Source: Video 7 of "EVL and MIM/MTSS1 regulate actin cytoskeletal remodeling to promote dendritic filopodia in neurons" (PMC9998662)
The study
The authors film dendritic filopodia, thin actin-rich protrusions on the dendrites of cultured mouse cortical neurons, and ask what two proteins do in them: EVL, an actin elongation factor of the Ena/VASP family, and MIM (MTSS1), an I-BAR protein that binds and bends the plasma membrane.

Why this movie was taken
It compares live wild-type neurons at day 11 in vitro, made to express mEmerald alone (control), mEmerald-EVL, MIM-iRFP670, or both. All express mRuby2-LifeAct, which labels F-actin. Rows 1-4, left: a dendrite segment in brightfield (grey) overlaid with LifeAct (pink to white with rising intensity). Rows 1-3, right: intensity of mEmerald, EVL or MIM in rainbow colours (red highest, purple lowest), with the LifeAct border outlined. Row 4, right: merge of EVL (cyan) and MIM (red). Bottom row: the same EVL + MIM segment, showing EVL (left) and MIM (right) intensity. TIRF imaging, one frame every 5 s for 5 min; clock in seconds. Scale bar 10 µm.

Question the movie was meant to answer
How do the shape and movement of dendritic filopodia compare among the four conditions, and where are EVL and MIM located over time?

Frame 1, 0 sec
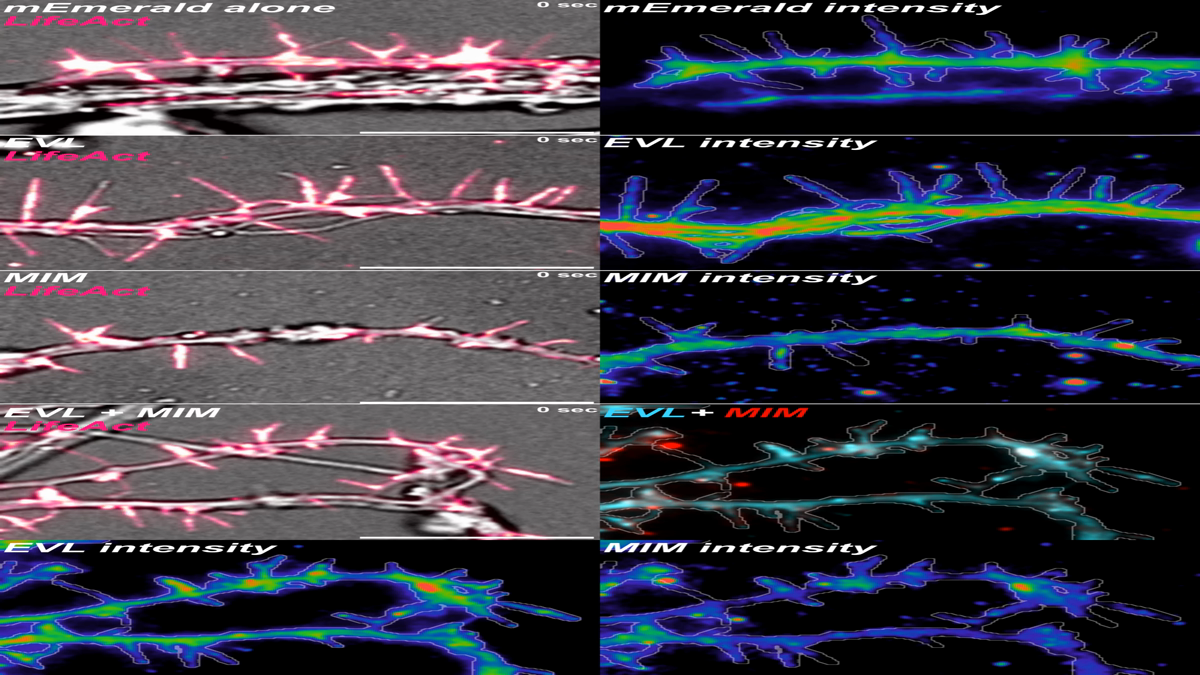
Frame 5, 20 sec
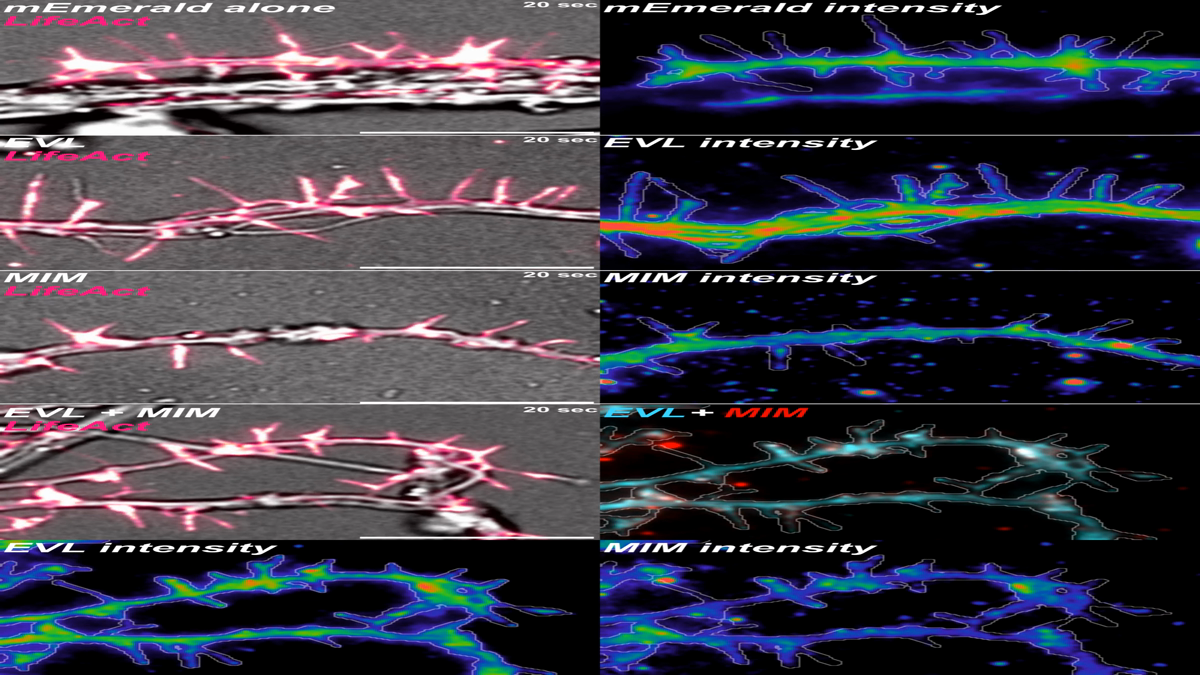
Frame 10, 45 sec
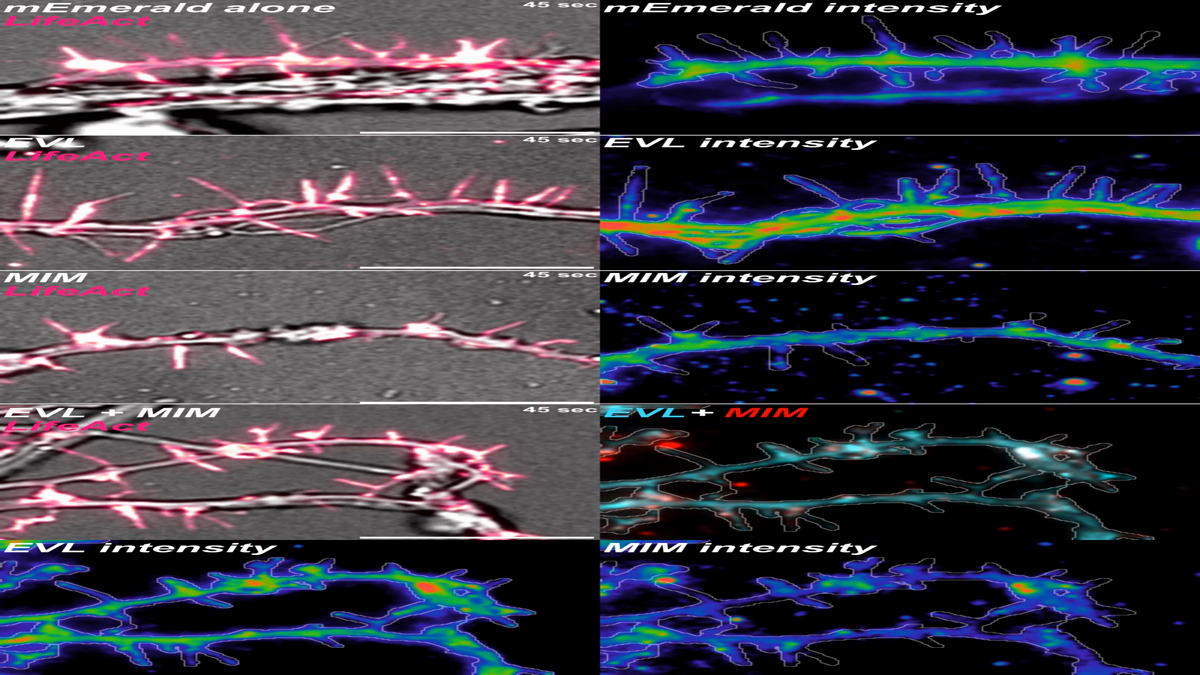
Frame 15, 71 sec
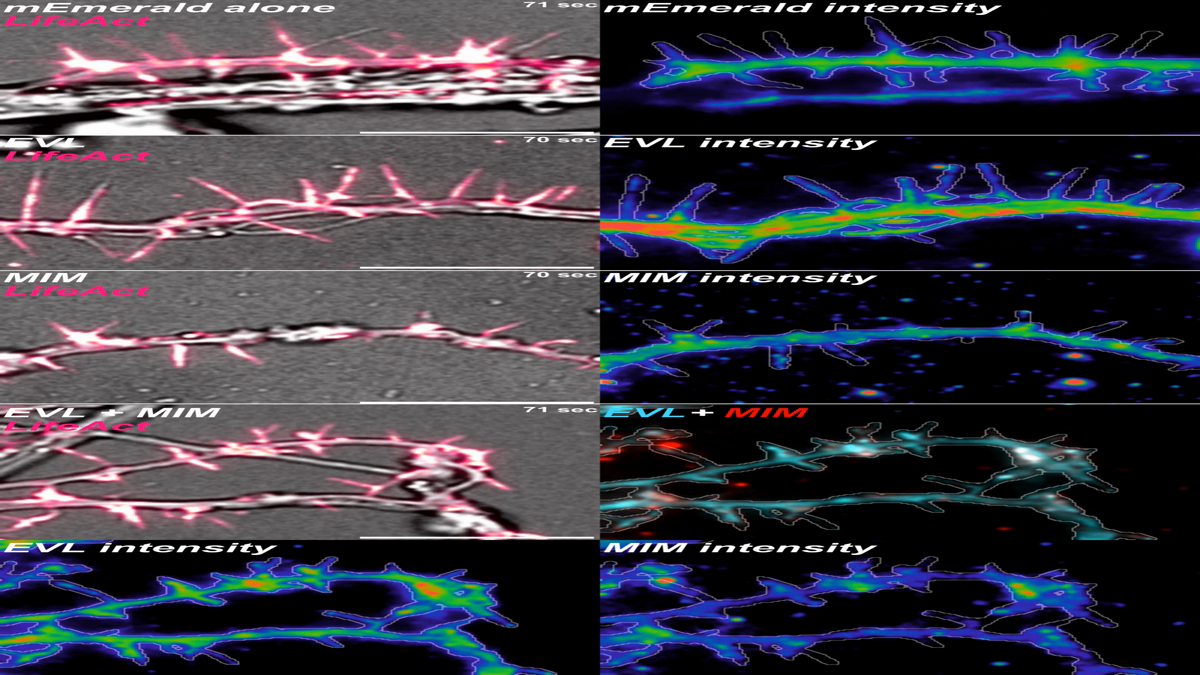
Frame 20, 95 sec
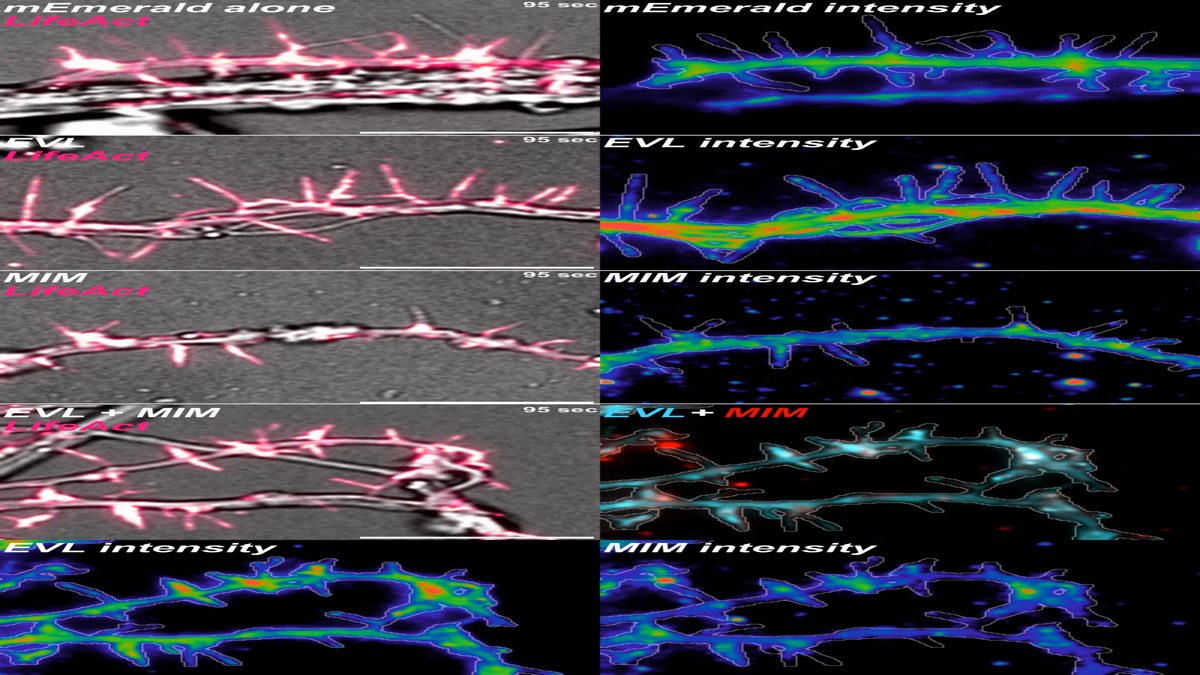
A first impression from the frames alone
An EVL focus stays at the tip of a withdrawing filopodium after LifeAct is lost behind it. Frames: LifeAct falls short of the tip by 20 s, before most of the shortening. An EVL spot remains at the tip around 40-45 s, apart from the outlined actin, and a short spike with tip EVL lingers to about 65 s before full loss. Established: Ena/VASP proteins sit at barbed ends and tips and favour elongation. Inference: the tip complex can outlast, or be uncoupled from, the bundle behind it, so loss may begin by severing or depolymerisation in the neck rather than by EVL leaving the tip.

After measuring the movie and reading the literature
EVL spot on a collapsing dendritic filopodium
In one withdrawing dendritic filopodium, a bright spot of the actin-elongation protein EVL near the end still contained dimmer actin and also the membrane protein MIM, so the movie cannot show whether EVL truly stays on after actin is lost.

What could not be tested comes first: this cell has no volume marker, no axial measurement, no simultaneous channels and no severing marker. The cause of the event is therefore open, and everything below is one event in one cell, read from display colours.

The event is real. The longest filopodium of the EVL+MIM neuron withdraws between about 20 and 70 s with a bright EVL patch near its end. The description needs correcting. At 20-26 s EVL stops short of the brightfield tip along with LifeAct. At 40 s the EVL spot sits inside its own closed LifeAct border, with MIM there too, while brightfield shows a continuous shaft. By 45 s it has rejoined, and its EVL peak lies behind the end. The last spike at 55-65 s carries EVL 3-7 px beyond LifeAct and loses both in the same frame. Across frames 1-14 EVL reaches farther than LifeAct in 10, level in 2, behind in 2, but it was already ahead before withdrawal.

Two measurements speak against a simple optical account. From 30 to 40 s EVL and MIM rose at the patch while LifeAct fell. And EVL and MIM in the neck were already near the display floor before 40 s, so only LifeAct is measured to fall there. A kinking filopodium partly outside the TIRF layer, imaged channel by channel, still fits the continuous brightfield shaft, the fork and the side-by-side signals, but I put it at only 0.45. LifeAct-selective loss in the neck is the main rival: LifeAct-rich tips, cofilin-rich bases and breaking points are known in growth cones. EVL retention while actin declines remains possible; severing is untested.

In Video 2, one EGFP-EVL filopodium holds a fixed tip spot in 20 of 20 frames (32-51), including 14 with the bright LifeAct front receded; weak LifeAct remains behind it. In frames 52-58 the spot fades in 7 of 7, three with LifeAct receded, and it is weak in frames 28-30 with LifeAct forward. It blinks independently of LifeAct and may be an adherent punctum. An EGFP-only filopodium also shows LifeAct fading towards its tip.

The source already reports persistent tip EVL, shows it through shortening, and shows EVL with MIM at tips. It does not, in what I opened, order LifeAct loss against EVL loss. Filopodyan followed ENA and VASP through retraction.

Verdict: observation partly confirmed; interpretation cannot be decided here; a new case of a known kind, low interest.

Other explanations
1. LifeAct-selective loss in the neck (depolymerisation, severing or cofilin-decorated actin). About 0.3. For: LifeAct fell at x=520-530 from 45-84 (frame 8) to 20-32 (frame 9); LifeAct-rich tips, cofilin-rich bases and kink/breaking points are published. Against: no cofilin or severing marker; LifeAct display is non-linear.
2. EVL (with MIM) retained at the end while actin declines, the first reader's idea in a narrower form. About 0.2. For: EVL and MIM rise as LifeAct falls (frames 7-9); EVL end ahead in 10 of 14 frames; Video 2. Against: LifeAct is still in the island, EVL falls short with LifeAct at frames 5-6, EVL was already ahead before withdrawal, and at frame 10 the EVL peak is behind the end.
3. Vesicle or surface debris. About 0.05. For: static MIM dots nearby. Against: the patch moves with the filopodium.

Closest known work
Nearest opened: PMC9998662 (source, passages and figures): persistent tip EVL, including during shortening; same protein and cells; no LifeAct/EVL order of loss.
PMC9068697 (opened, passages): growth-cone filopodia with LifeAct-rich tip, cofilin-rich base, kink/breaking points; similar LifeAct layout, but cofilin labelled, no EVL, other structure.
PMC5626553 (opened, passages): ENA and VASP at tips through extension and retraction, several subpopulations; growth cones, no LifeAct/EVL order in what I read.
PMC8960877 (not opened, abstract opening): filopodia twist and buckle while shrinking.
PMC11006392 (not opened, abstract opening): Ena-TOCA-1 in protrusion.
Left as new: only one example of EVL and MIM rising as LifeAct falls in a detached distal island.

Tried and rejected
My first draft said all labels brighten together at the patch and dim together in the neck, and called this an artefact; a check contradicts both halves, so the claim is withdrawn and the probability lowered. Automatic brightfield tip tracking was too noisy; brightfield is by eye. Detached LifeAct components (Video 2: EGFP 143, MENA 553, EVL 334; main: mEmerald 229, EVL 219, MIM 145, EVL+MIM 318) include labels, background and dendrite fragments, so they do not compare conditions. By eye, LifeAct fades towards one EGFP-only filopodium's tip while faint EGFP remains (Video 2 frames 14-20).

